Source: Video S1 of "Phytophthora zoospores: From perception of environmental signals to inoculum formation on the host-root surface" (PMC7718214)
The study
A review of how soil, microbes and host plants influence the swimming and behaviour of Phytophthora zoospores, the single-celled, wall-less spores of these plant pathogens. Each zoospore has an ellipsoidal body and two flagella, one directed forward and one backward.

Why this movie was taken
It illustrates zoospores as microswimmers. Phytophthora parasitica zoospores (species taken from the matching figure) swim in water, with no stimulus or obstacle described. No fluorescent marker is mentioned. Left: the light-microscope image with a clock. Right: apparently the same field after image processing, with tracks drawn by the TrackMate plugin. Track colour gives mean speed, from blue (37.8 µm/s) to red (201.6 µm/s). The magenta circles are probably the software's cell detections. The printed clock runs from 0.000 to 3.600 s. Scale bar 20 µm.

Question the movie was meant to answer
How do zoospores move in plain water, in terms of speed, direction and path shape?

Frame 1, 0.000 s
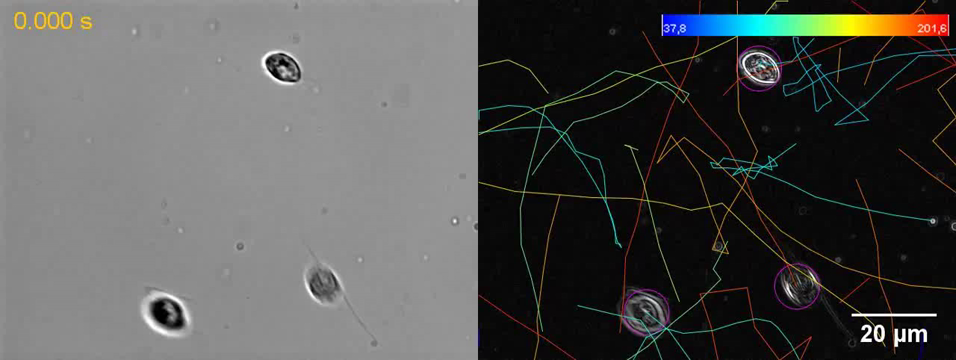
Phytophthora zoospores are the swimming, infective stage of the pathogen: wall-less single cells that live on stored reserves until they reach a root and encyst. From other work, dynein motors bend two different flagella. The anterior one carries stiff hairs (mastigonemes) that reverse the thrust of its wave, so it pulls the cell forward as the main motor. In *P. parasitica* the longer posterior one adds a smaller forward thrust and pauses during turns, when the anterior one changes its stroke and swings the body (PMC9068220). With no wall to resist osmotic swelling, the cell bails out water with a contractile vacuole. The movie asks how this machinery moves cells when no root signal or obstacle is described.

Three zoospores are in view, each an ovoid roughly 10 µm long. None has visibly rounded into a cyst. One displays fine flagella extending from opposite ends, the longer reaching well over a body length; a still cannot show which one leads. The other two probably have theirs too, blurred by beating or out of focus.

The tracks are already drawn, so they summarise swimming across the recording rather than before this moment. Some cells run fast along long, gently curved paths; others, slower on average, double back through sharp turns within a small area. Zoospores therefore seem to alternate runs with reorientations even in plain water, which the coming frames can test.

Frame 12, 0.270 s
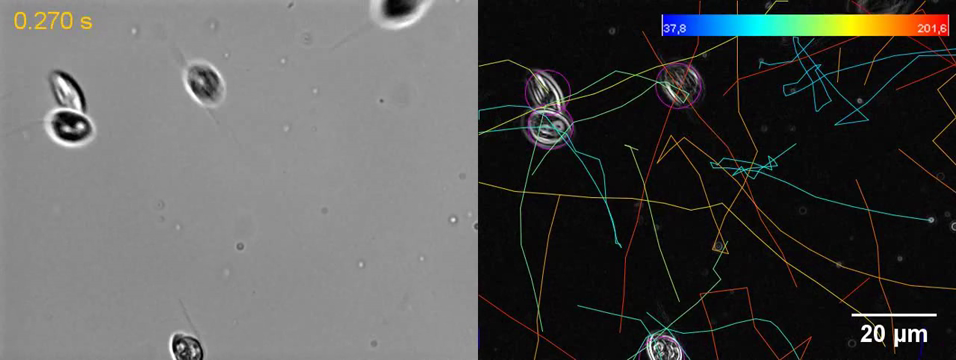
The zoospores show both halves of the run-and-reorient pattern suggested earlier. One cell holds a nearly straight run at about 200 µm/s, some 20 body lengths per second. Its shorter flagellum leads and the longer one trails, settling which end is which and fitting the picture of a hairy anterior flagellum pulling the body.

The zoospore starting in the upper part of the field instead pivots almost in place for about 0.1 s, then leaves along its new axis at roughly 170 µm/s with a flagellum trailing. The lower one does the reverse: it runs, brakes by about 0.09 s, then barely drifts. Water's viscosity stops so small a cell almost at once, so braking probably means that flagellar thrust dropped or became misdirected; the beat itself is not resolved.

Two newcomers converge and overlap, but they may lie at different depths, so contact is unproven.

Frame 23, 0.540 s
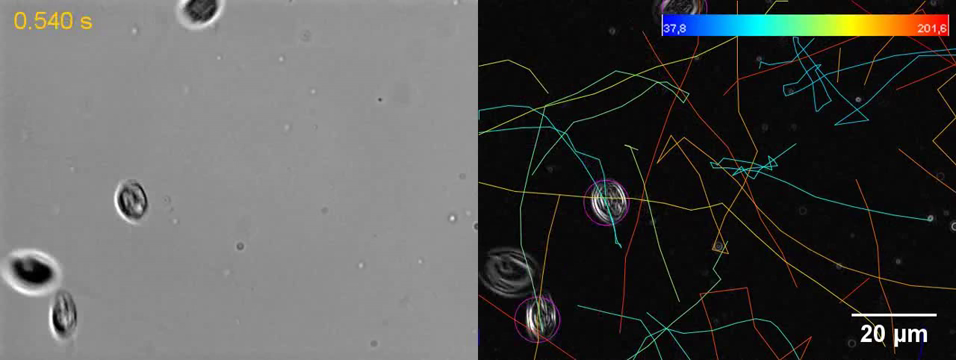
The zoospores now show what a pause can be for: it separates one run from the next and lets the cell take a new heading. The lower zoospore that had braked turns its long axis and is swimming at about 170 µm/s within roughly 0.1 s, so its stop was not a failing motor or the start of encystment. The upper zoospore runs at nearly 190 µm/s, halts for about 0.09 s, then leaves on a sharply different heading. It looks round while halted, but is ovoid again as it goes, which fits a body tipped end-on, out of the imaging plane. A brief change in flagellar beating probably swings the axis; the beat remains unresolved.

The overlapping pair separates without sticking. The slimmer cell swings its axis, speeds up to 200–230 µm/s and then crosses the lower zoospore at about 0.5 s, again without stopping. Its former neighbour curves away by some 70°, slowing from about 140 to 60 µm/s before regaining about 105, so zoospores can also steer gradually, without a full stop. While it curves, a nearly straight flagellum roughly 20 µm long keeps pointing back along the path it came by. That length suggests the posterior flagellum, resting while the anterior one turns the body. Differences in focus favour both passes being at separate depths, though a brief touch or flow disturbance cannot be excluded.

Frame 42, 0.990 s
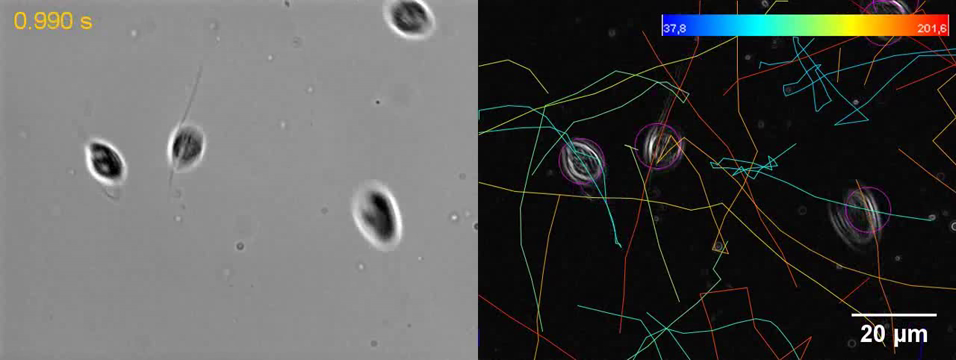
One zoospore makes a full U-turn in open water, showing that reorientation can nearly reverse a path without an obstacle in view. The central cell slows from about 105 to 20 µm/s and its body axis swings round, while a nearly straight flagellum keeps pointing back along the approach path. The cell then returns that way, but this flagellum does not pull it: the body draws level with it, and by 0.99 s it lies folded in a hook behind the cell. A shorter, blurred flagellum has meanwhile appeared ahead of the body. The straight one is therefore best read as the posterior flagellum, resting passively, while the anterior one swings the body and then resumes pulling. That matches turns described in *P. parasitica*, where the posterior flagellum stays stretched and immobile (PMC9068220). Backing up on reversed thrust fits poorly, because a flagellum leads and the other is left behind.

Speed recovers over about 0.3 s, to roughly 130 µm/s. Viscosity leaves no inertia to overcome, so thrust itself must be rebuilding gradually, slower than the restarts seen earlier; the resting posterior flagellum may be part of the reason. Such turns help explain this track's low mean speed.

Meanwhile two newcomers hold smooth runs at 180–190 µm/s, one with its long flagellum trailing. The other blurs as it goes, probably swimming out of focus, so projected speeds can underestimate true ones.

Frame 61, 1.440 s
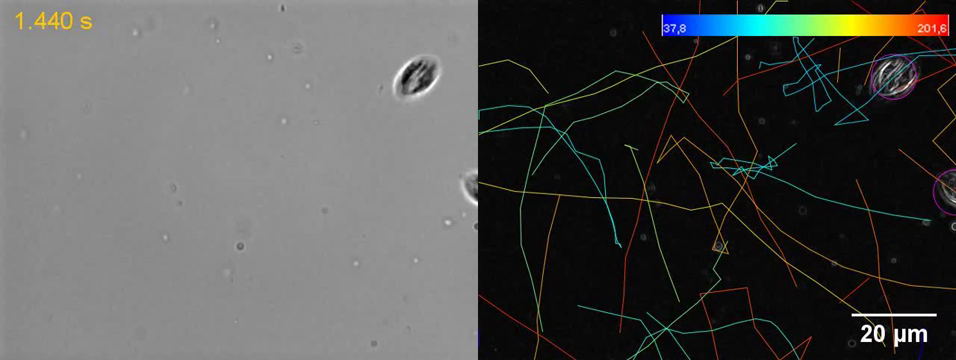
The zoospores now show that a path can bend while speed barely changes. The cell running toward the upper edge bends its path from one side to the other at a steady 180–195 µm/s, and another holds about 200 µm/s along a nearly straight run with its long flagellum trailing. The side-to-side bend departs only about 3 µm from a straight line, so it need not be steering: *P. parasitica* bodies gyrate along a helix about 4 µm in radius (PMC9068220), which would look like this in projection. The cell that made the U-turn peaks near 150 µm/s, then slows to about 105 while curving by roughly 45°. Its shorter flagellum leads and its longer one trails, bent along the curve. A slight asymmetry in either flagellum's beat could produce so marked a curve.

A smaller newcomer repeats the sharp turn: it enters at the lower edge, nearly stops as its axis swings, then leaves the way it came, all within about 0.3 s. Recurrence in a second cell suggests that reversal is a spontaneous part of swimming, although an unseen cue is not excluded.

The field almost empties because runs this fast cross its roughly 110 µm width in about half a second; two new zoospores are already entering.

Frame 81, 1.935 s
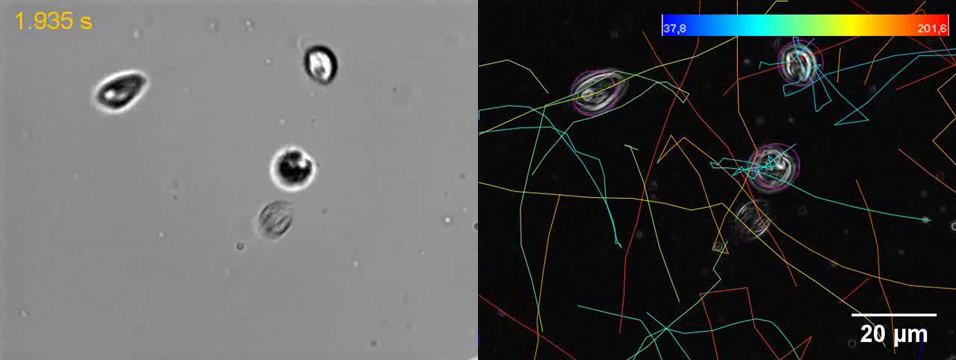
The zoospores now switch from travelling to prolonged local reorientation. A fast swimmer at about 200–240 µm/s drops to a drift within about 0.1 s, then stays within some 8 µm for about 0.3 s, at one point sliding back along its approach at up to 120 µm/s. Its outline goes round, ovoid and round again, so the body is probably tumbling out of the image plane rather than encysting. Early in this stall a nearly straight flagellum points back along the approach path, presumably the posterior one at rest. Work on *P. parasitica* describes this pattern: the posterior flagellum pauses while the anterior one changes its stroke and swings the body, with back-and-forth movements of the cell (PMC9068220). The slide back is probably such a movement.

A second runner stops abruptly, from about 180 to 30 µm/s within 0.05 s, stays almost in place for some 0.1 s, turns, and heads back at 60–75 µm/s. A third also slows and looks round, but resumes near 145 µm/s on almost its old heading, so a stall need not change course. These stalls begin well apart, arguing against a single obstacle.

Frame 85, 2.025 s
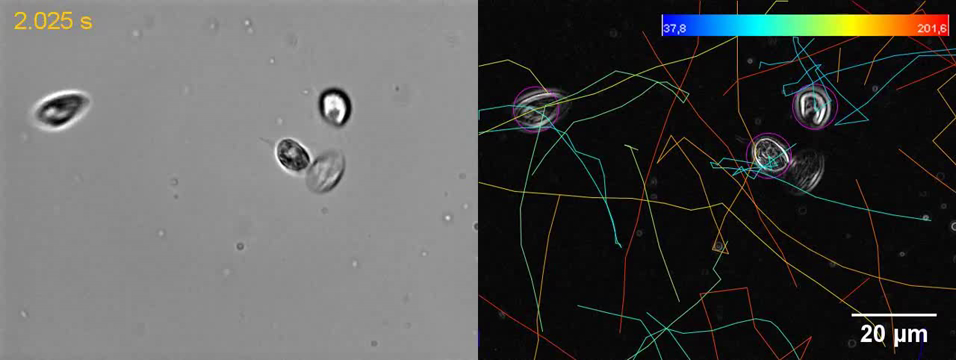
The stalled zoospore in the middle tips back into the imaging plane, which supports reorientation rather than encystment. Its round outline becomes ovoid and sharply focused, and a thin flagellum is visible at one end. It still only drifts, at about 35 µm/s, so the body axis turns well before thrust returns; the flagellar beats are probably not yet coordinated for propulsion.

A fainter zoospore passes right beside it at about 170–200 µm/s without slowing or bending its path. Neither cell sticks, and their unequal focus suggests different depths. The passing cell's flow could have nudged the stalled one, but that cell was already tumbling.

The other two cells are running. The upper one makes about 120 µm/s, with a long flagellum trailing at one point, while the leftmost holds about 160–180 µm/s. Stalling and running side by side in the same water suggest that each cell times its own stops, rather than all answering a shared cue.

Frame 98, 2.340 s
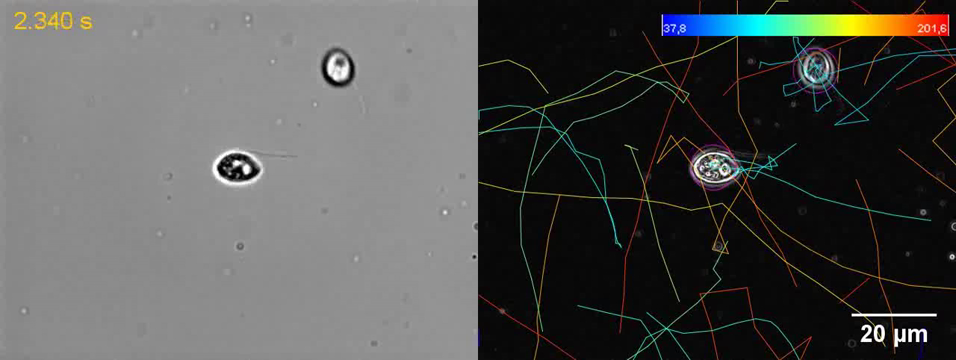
A zoospore can string several stalls together, separated by only a single dart. The middle cell breaks out of its stall toward the side where its flagellum had pointed, reaching about 180 µm/s for roughly one body length. As it goes, a short hooked flagellum appears behind it and then straightens into a trailing one. As in the earlier U-turn, the visible flagellum was therefore probably the resting posterior one, overtaken by the body and left behind, while the unseen anterior one pulled. The cell then stops again within about 0.1 s. While it is stopped, its outline goes from round and notched to ovoid; the notch is probably the ventral groove, where the flagella insert, seen end-on. A long, nearly straight flagellum keeps pointing back along the dart as the body turns. This is further support for a paused posterior flagellum, with the anterior one (not seen) probably turning the body.

The upper zoospore nearly halts, looking round, then tips into an ovoid and leaves with a flagellum trailing, rebuilding speed unevenly to about 90 µm/s. The runner passes beside it at about 180 µm/s on average; the upper cell had already slowed, though a flow nudge remains possible. Such chained stalls keep a cell local and lower its mean track speed.

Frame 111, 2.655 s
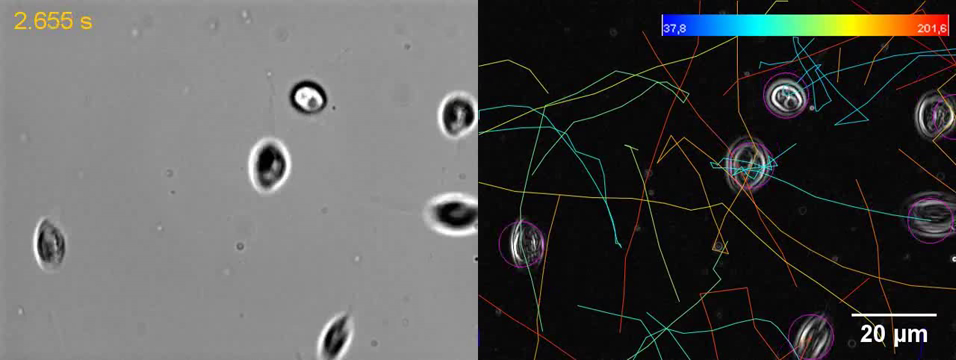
A prolonged stall ends here with a full-strength run, confirming that this cell was reorienting rather than giving up motility. The middle zoospore drifts at about 60 µm/s, jumps to roughly 160 within 0.05 s, then builds to 200–220. It leaves toward the side where its straight flagellum pointed, yet that flagellum is not what pulls it. The body slides past it, the flagellum folds into a hook behind, and within about 0.1 s it streams out as the long trailing flagellum. That identifies it as the posterior one, passive through the turn and the first part of the run, so the unseen anterior flagellum must have turned the body and started it off. In other *P. parasitica* turns, too, the cell first leaves on the anterior flagellum alone, before the posterior resumes beating (PMC9068220).

The upper zoospore stays in its slow mode, ending only about 10 µm away after wandering at about 15–90 µm/s as its outline turns. A newcomer passes close beside it at about 200 µm/s, then brakes to about 85 a body length or more later. A delayed reaction is possible, but a self-timed stop fits equally well. Another newcomer, at the left, speeds up from 65 to 180 µm/s while changing focus, so part of that gain may be levelling into the imaging plane.

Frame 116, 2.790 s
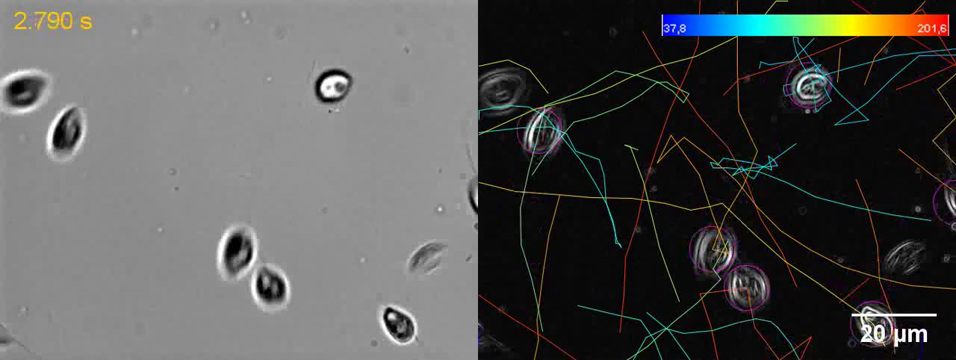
Zoospores can dip in speed without completing a turn. The newcomer that braked beside the upper cell never fully stopped: its speed climbs from about 110 to 190 µm/s over some 0.1 s, and its drawn track bends only modestly. Thrust was probably weakened briefly rather than switched off, and nothing here shows that its neighbour caused it.

That cell now meets another, coming almost head-on at 175–205 µm/s. Their outlines nearly touch and both are in fair focus, so a collision or hydrodynamic interaction is more plausible than in earlier passes. Neither has slowed before meeting. Drawn tracks have sharp corners at this spot, but tracking software can exchange the identities of cells this close, so the corners alone are not evidence of a deflection.

The upper zoospore stays in slow mode at 25–60 µm/s, with a flagellum intermittently visible, while the leftmost holds about 180–210 µm/s. Another runner at over 200 µm/s fades as it leaves the focal plane and loses its detection circle, so fast tracks are cut short by depth as well as by field width.

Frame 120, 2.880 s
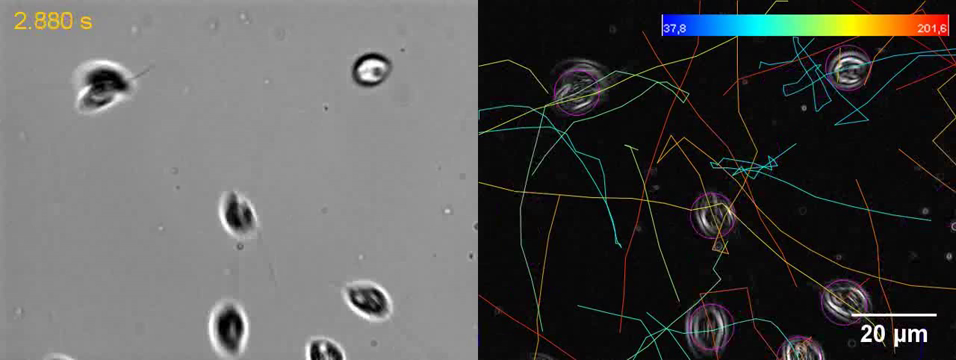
The two zoospores meeting nearly head-on slide past each other at full thrust, with no braking, tumbling or sticking. Both hold about 180–215 µm/s on nearly unchanged headings, and the upward-moving cell keeps a short flagellum in front and a long one behind. Any hydrodynamic nudge is therefore weak. The sharp track corners at this spot are not deflections but the software swapping the two cells' identities, since the joining segments link one cell's old position to the other's new one. Some other corners could be similar errors.

The pair near the upper left differs. One cell turns by some 45–50° while swimming at roughly 125–155 µm/s, as a faster one (about 190–200) overlaps it with a flagellum projecting ahead. Overlapping outlines imply different depths, so a flow disturbance or a self-timed turn remains possible.

The upper zoospore leaves slow mode, reaching about 120 µm/s, so its long stall was also temporary.

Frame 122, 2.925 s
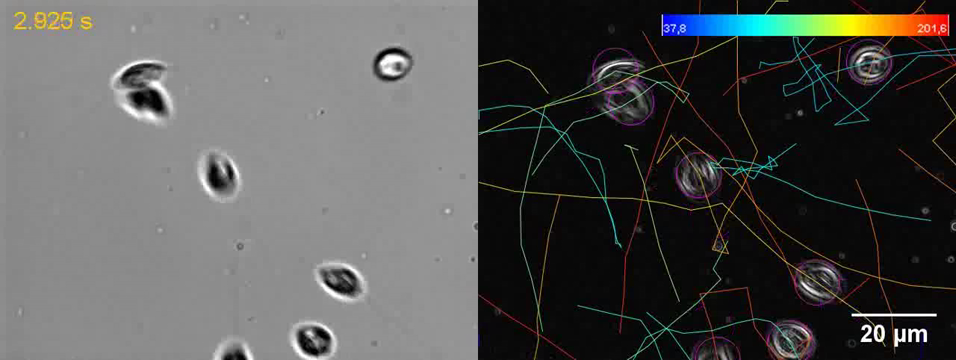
Zoospores come out of close encounters still swimming, which supports independent motors with little contact response. The overlapping pair near the upper left separates into two outlines, and neither cell stops or sticks. They have crossed, if the heavy halo of one and the crisp texture of the other identify them: the textured cell is now uppermost, while the haloed one has bent its path down past it. Both axes have therefore turned during the overlap, though speeds cannot be read reliably while outlines merge, and self-timed turns at different depths remain possible. The tracking software had marked only one cell during the overlap.

The cell that passed its neighbour head-on keeps going at roughly 230 µm/s, while that neighbour leaves the field, so the encounter triggered no visible delayed stall either. A runner to the right holds about 175 µm/s.

The upper zoospore sustains about 115 µm/s, so leaving slow mode was a real restart. It still looks nearly round, which suggests its axis is tilted out of the imaging plane; if so, its true speed is higher.

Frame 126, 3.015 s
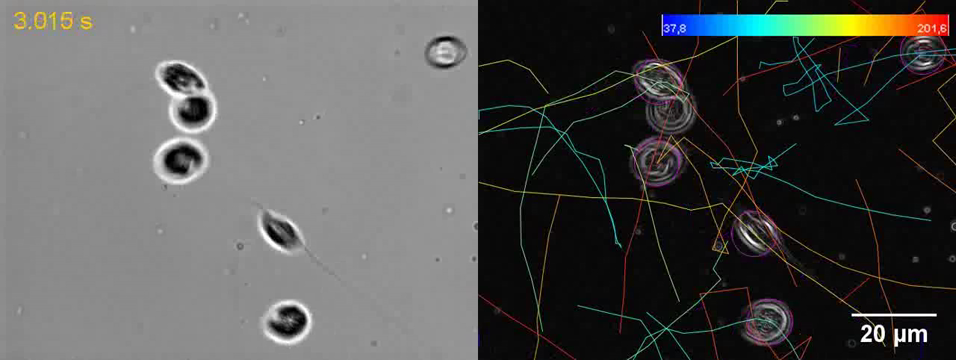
Zoospores again pass side by side without an immediate stall. One cell of the former overlapping pair runs toward the middle runner; they pass in opposite directions at about 215–240 µm/s, then both drop to about 145 and bend their headings by some 20–25°. Both also look rounder, so they may have tilted out of the imaging plane; a mutual flow disturbance is possible. The software marked a single cell between them, so the drawn zigzag here is partly artefact, not turning. The pair's other cell stays slow (about 100–110 µm/s).

A separate runner at about 200–215 µm/s has its short flagellum ahead and its long one trailing nearly straight for some 20 µm, as expected if the anterior flagellum does most of the pulling. The lowest zoospore brakes from at least 115 to 50 µm/s with no cell touching it.

The zoospore that left slow mode becomes ovoid along its path and reaches about 155 µm/s. This supports the suspected tilt, with part of the gain probably from levelling.

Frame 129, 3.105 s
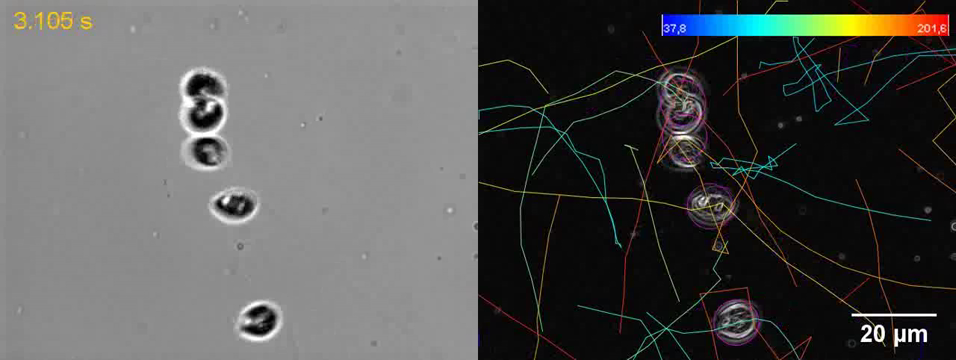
Several zoospores now stall close together, which weakens my claim that encounters cause little response. The three in a row near the upper left overlap or nearly touch, and all are slow at some point. If I match them correctly, the uppermost drops from about 105 to 20 µm/s, while the middle and lowest first creep at 25–35. The lowest then reaches about 105, so the stall is not lasting adhesion. Crowding could disturb flow or mechanically trigger a stroke change; coincident self-timed turns at different depths remain possible.

The runner below them brakes from about 220 to 75 µm/s within 0.05 s, roughly a body length before reaching them, and its axis swings by some 35°. The drawn track bends here too, so this turn is real. Touch is unlikely at that spacing; flow disturbance or a spontaneous change in flagellar beating fits better.

The lowest, isolated zoospore restarts gradually, from about 65 to 90 µm/s, showing that slowing and recovery need no neighbour.

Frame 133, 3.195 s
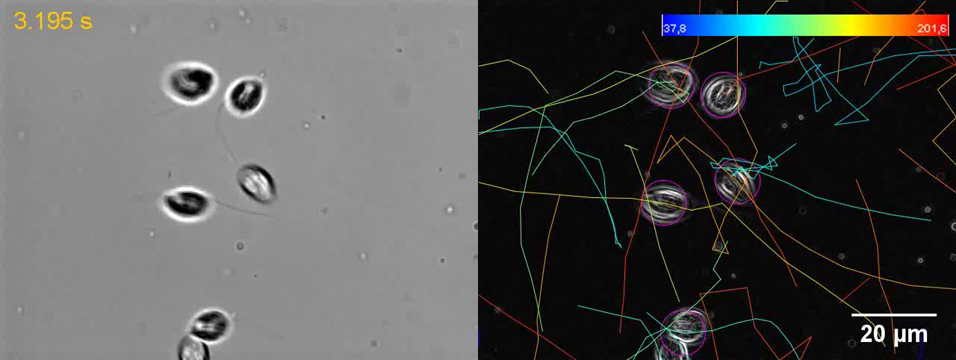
The crowded zoospores break up and swim apart within 0.1 s, so their shared slowdown was a temporary loss of propulsion, not lasting adhesion or encystment. The middle cell of the three climbs to about 105, then 140 µm/s, while the lowest reaches 150–160 along a nearly perpendicular path. The uppermost still creeps at about 40 µm/s as its outline becomes ovoid, probably levelling before thrust returns. This staggered recovery suggests that each cell resets its own flagellar beat. A flow disturbance or brief touch could still have helped trigger the stalls, although the lowest cell's different focus favours separate depths.

The runner that braked below them regains about 150 µm/s on its new course, its long flagellum trailing nearly straight. Its turn therefore redirected the run rather than ending it.

The isolated lower zoospore reaches about 135 µm/s, completing its recovery. It now overlaps a newcomer at the lower edge without visibly slowing, though one frame cannot establish contact.

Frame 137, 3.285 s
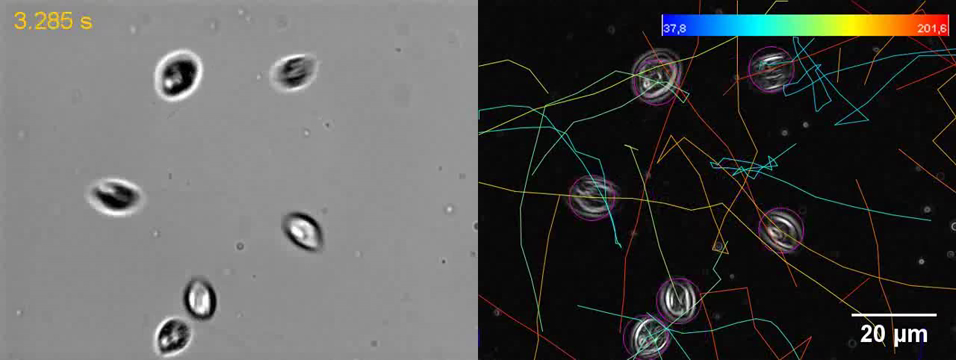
The zoospores that slowed together have now separated into independent states, so one cell's restart does not set its neighbours'. The uppermost zoospore drifts at about 70 µm/s, then stops while its ovoid body swings by roughly 50° in the imaging plane. My last note took its ovoid shape as a sign that thrust was about to return; instead it kept turning, with a flagellum still pointing away from one end. An asymmetric anterior beat is probably rotating it.

Its former neighbour instead turns while swimming, curving by about 25° as it speeds up from roughly 120 to 170 µm/s. Two others hold steady runs at 180–200 µm/s, including the runner that had braked, its long flagellum trailing.

At the bottom, the isolated zoospore and the newcomer cross. Their outlines overlap almost completely, then separate, and their opposite focus contrast favours different depths. If contrast identifies them correctly, the newcomer continues at about 140–150 µm/s and the other averages about 100, with neither sticking or stalling.

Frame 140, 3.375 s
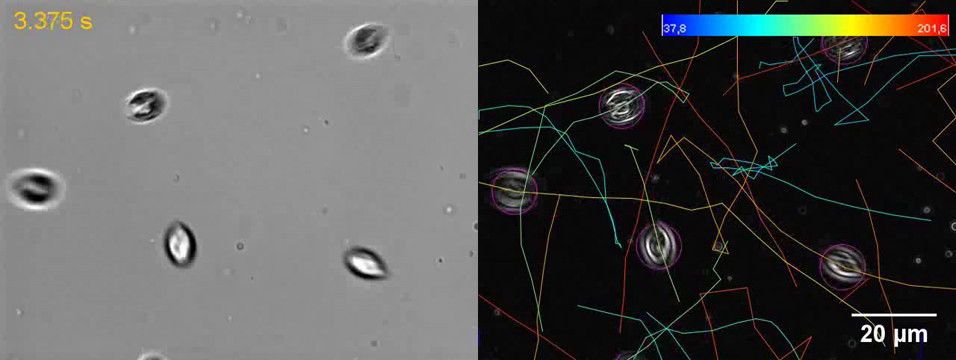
The uppermost zoospore ends its stall. After drifting, stopping and rotating, it swims off at about 95 and then 140 µm/s, and its ovoid outline keeps swinging toward its new, slightly curving path. The in-place rotation I described was therefore the reorientation phase before a new run. Thrust and turning overlap during this restart, which probably reflects a propulsive anterior beat returning while still a little asymmetric. Its halo also shrinks, so it may be changing depth as it goes.

All three zoospores that slowed together have now recovered at different times, which further argues against lasting injury, adhesion or encystment and for each cell resetting its own beat.

The others show the stable running state: three hold about 180–210 µm/s on nearly straight or gently curved paths. The zoospore that came in at the lower edge swims at a steady 155 µm/s after its crossing, while its partner leaves the field, so the overlap caused no visible delayed stall in the cell still in view.

